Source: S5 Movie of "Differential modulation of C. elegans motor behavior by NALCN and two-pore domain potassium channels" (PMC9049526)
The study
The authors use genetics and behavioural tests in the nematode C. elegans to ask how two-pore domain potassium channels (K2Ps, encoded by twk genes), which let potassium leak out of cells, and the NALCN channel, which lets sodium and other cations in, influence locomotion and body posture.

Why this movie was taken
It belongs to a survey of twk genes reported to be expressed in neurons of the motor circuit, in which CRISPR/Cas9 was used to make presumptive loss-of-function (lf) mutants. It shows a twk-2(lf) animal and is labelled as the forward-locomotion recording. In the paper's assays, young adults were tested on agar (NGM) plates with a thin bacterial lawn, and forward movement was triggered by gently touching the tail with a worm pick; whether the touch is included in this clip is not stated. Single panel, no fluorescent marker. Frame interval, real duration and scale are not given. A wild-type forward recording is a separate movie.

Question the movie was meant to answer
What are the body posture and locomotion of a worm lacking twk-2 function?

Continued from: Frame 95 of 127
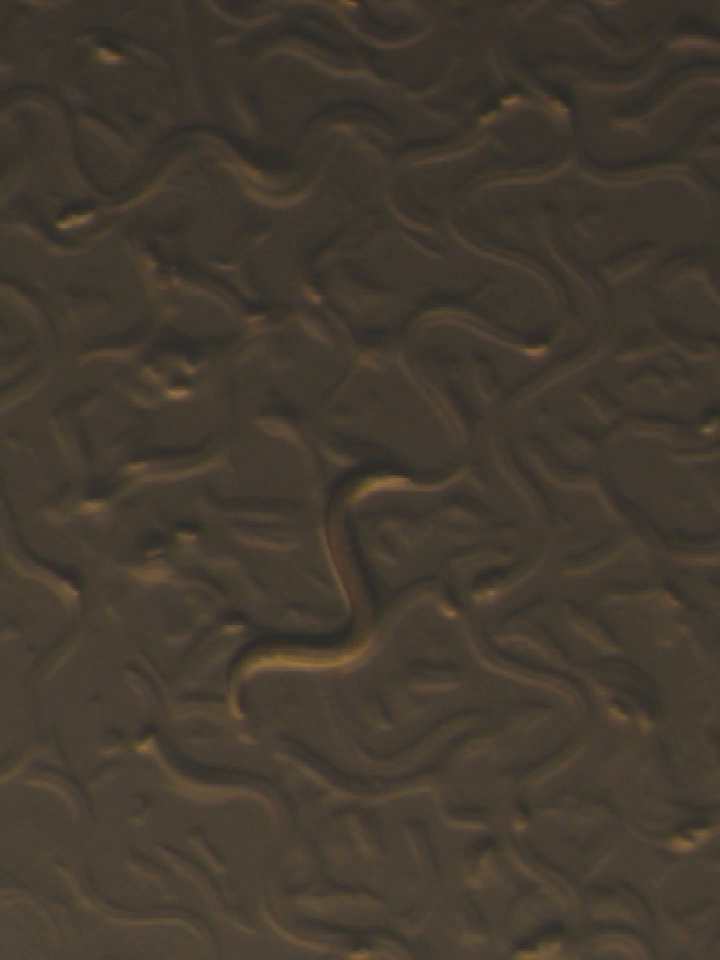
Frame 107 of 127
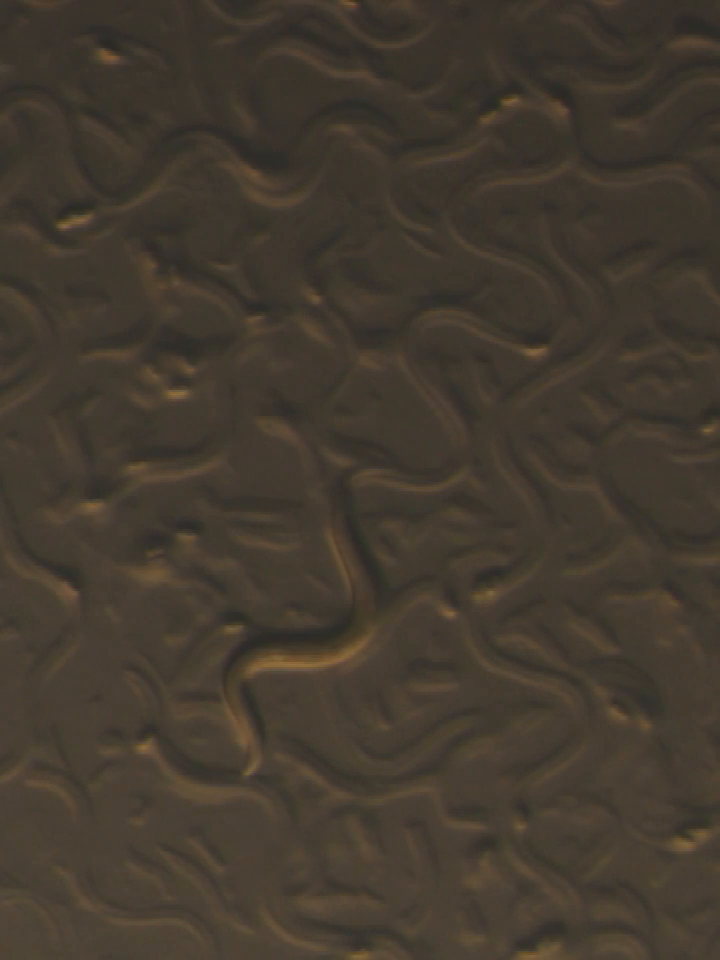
The mutant finishes one head flexion and begins the opposite one, so its forward rhythm still alternates without TWK-2. The head first curls farther the same way, then pushes ahead nearly straight, and from about frame 105 its tip bends to the other side. Head motor neurons have probably switched again, some 16 or 17 frames after the last switch. That is slightly sooner than the earlier 19 to 20, so the rhythm is only roughly regular. The tip is also just reaching an old track, whose ridge could have turned it early.

The last head turn is now a neck bend, nearly fixed on the agar as the body threads through it, while the bend behind it becomes a little rounder as it passes into the posterior half. The hindmost bend runs off the tail, which straightens and leaves an empty groove, consistent with B-type relay reaching the rear. The worm advances about a sixth of a body length without pausing, reversing or coiling.

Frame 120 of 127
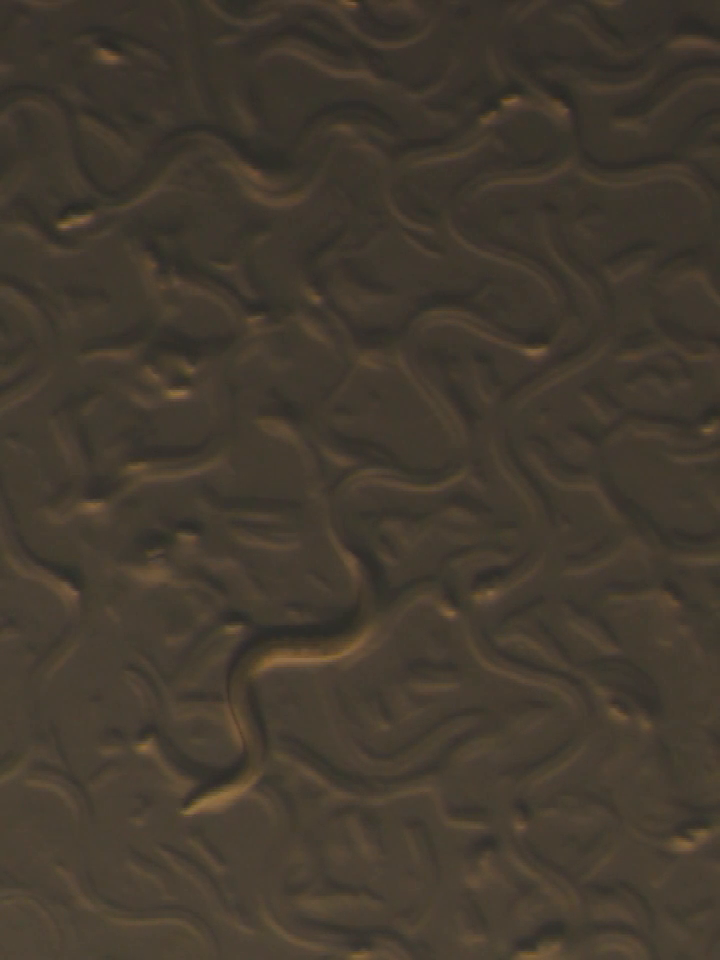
The mutant carries its new head flexion into another full turn, then eases it open, so forward alternation continues without TWK-2. The head first sweeps across the line of the neck and runs along the old track until about frame 116. It then swings partly back and pushes out of the track, leaving a more open bend than a few frames before. Head motor neurons have probably reduced drive to the contracting side. The tip is not yet clearly flexed the other way, so I would not count this as a switch. Leaving the track shows the groove does not dictate the path, though it may have helped shape the turn.

The two older bends keep their places on the agar: the former neck bend now lies near midbody, and the one behind it has reached the tail region. The tail leaves empty groove as the worm advances about a fifth of a body length. B-type relay and D-cell relaxation therefore probably still reach the rear, with no pause, reversal or coiling.

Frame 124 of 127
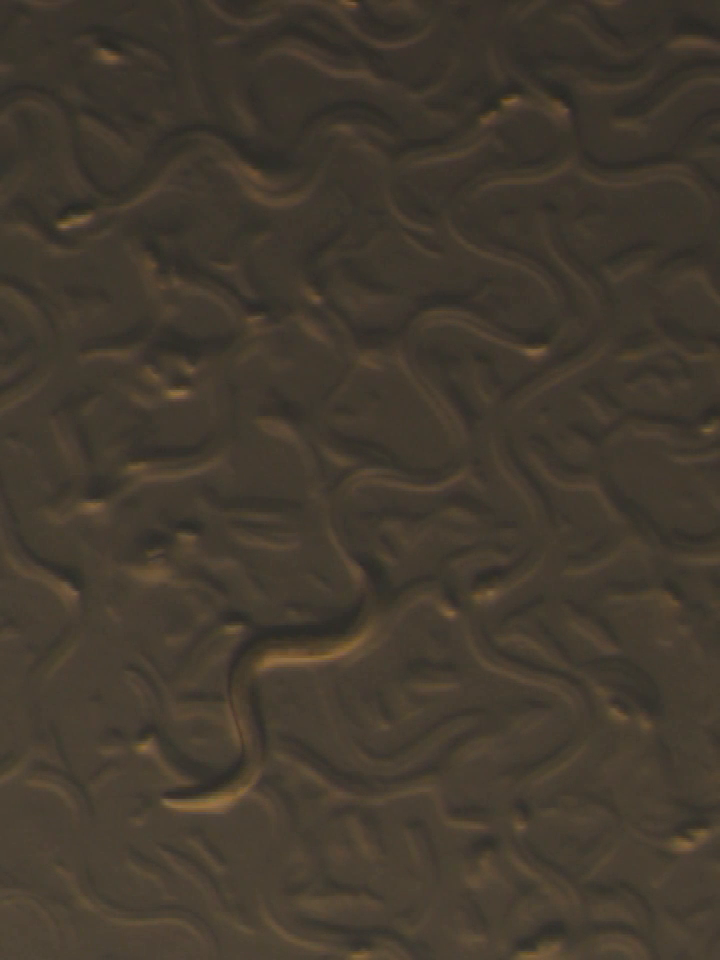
The mutant tightens its current head bend again instead of switching sides. Having eased open, the head keeps roughly its line until frame 122. At frame 123 its front flexes back the same way, opposite to the neck bend. The last frames repeat that image, so how long the curve lasts is not recorded. The opening noted earlier was therefore a brief relaxation within one bend, like the easing and renewed flexion seen to the same side around frames 38 to 45.

Head motor neurons probably renewed their drive to the same muscle side. In other work, SMD neurons drive quick head casts that ride on the slower B-type bending rhythm, favour the side of the preceding bend and do not delay the rhythm (PMC7014571), which could explain this. About 18 frames after the last switch the flexion persists, still within the 17 to 22 frames separating earlier switches, so the rhythm has not visibly broken.

The neck and posterior bends keep their places on the agar while the tail slips slightly farther forward. Head advance is small, under a tenth of a body length over these few frames, without reversal or coiling. Renewed flexion alone does not show overexcitability from losing TWK-2.

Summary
A crawling worm makes thrust by passing alternating dorsal and ventral bends from head to tail. In other work, head motor neurons help start each bend, B-type neurons excite the next muscles, partly by sensing the bend in front (PMC8560089), and D cells relax the opposite side. K2P leak holds such neurons near rest against NALCN.

The twk-2(lf) adult began in a smooth S (frames 1–5, one held image), moved forward from frame 6, and ended more than one body length from its start. Its head switched bending side near frames 9, 27, 46, 66, 88 and 105, that is every 17 to 22 frames. Each flexion through frame 88 became a body bend that stayed nearly fixed on the agar while the body threaded through it, and earlier bends ran off the tail, leaving grooves. Two flexions to the same side eased and then tightened again, at frames 38–45 and 117–123; the second persisted at the end. No reversal, clear stall or coil appeared.

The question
The movie answers partly. This twk-2(lf) animal holds a sinuous posture with alternating bends and crawls forward continuously with little slip (frames 6–123; clearest at 29, 67 and 95). Forward drive, alternation and propagation therefore do not require TWK-2, assuming the allele removes its function. The animal is neither limp, rigid nor coiled.

Beside the study's wild-type forward clip, this animal looks more deeply bent. Its main bends turn the body axis through about 110–170 degrees, against 60–120 in wild type, and its end-to-end distance is 0.5–0.8 of body length, against 0.8–0.9. Bends in the twk-40(lf) clip are deeper still (about 130–200 degrees in most). Switch spacing (21–24 frames in wild type) and net advance per frame are similar, but without real time, speed cannot be compared firmly. With one animal per clip, on different plates and possibly touched beforehand, deeper bending is a lead, not a shown effect of TWK-2 loss, and nothing is learned about reversal. Compensation by other K2Ps remains possible.

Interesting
1. Two head bends eased and tightened without switching (frames 38–45 and 117–123), while switch timing stayed roughly regular. Fast SMD head casts nested in the slower B-type rhythm (PMC7014571) could explain this, or TWK-2 loss could weaken termination of a bend. Low confidence; two events. Compare head angle in many mutants and wild type, with calcium imaging of SMD and B-type neurons.

2. The head met old tracks around frames 67 and 105, near two switches, yet left tracks around frames 87 and 116. Ridges could advance the switch through touch or stretch sensing, but the intervals ending there (about 20 and 17 frames) resemble the others, so chance is likely. Low confidence. Test on smooth agar, on printed grooves, and in mechanosensory mutants.

3. The rear body shifted inward by up to about half a body width as it followed some bends (frames 39–48 and 87–95). The wild-type clip suggests a similar shift, so this is probably ordinary slip or a tail cutting the corner rather than a mutant trait. Moderate confidence in the shift, low in the cause. Measure curvature along the body in mutant and wild type, and if bend depth differs across many animals, restore TWK-2 in chosen neurons.

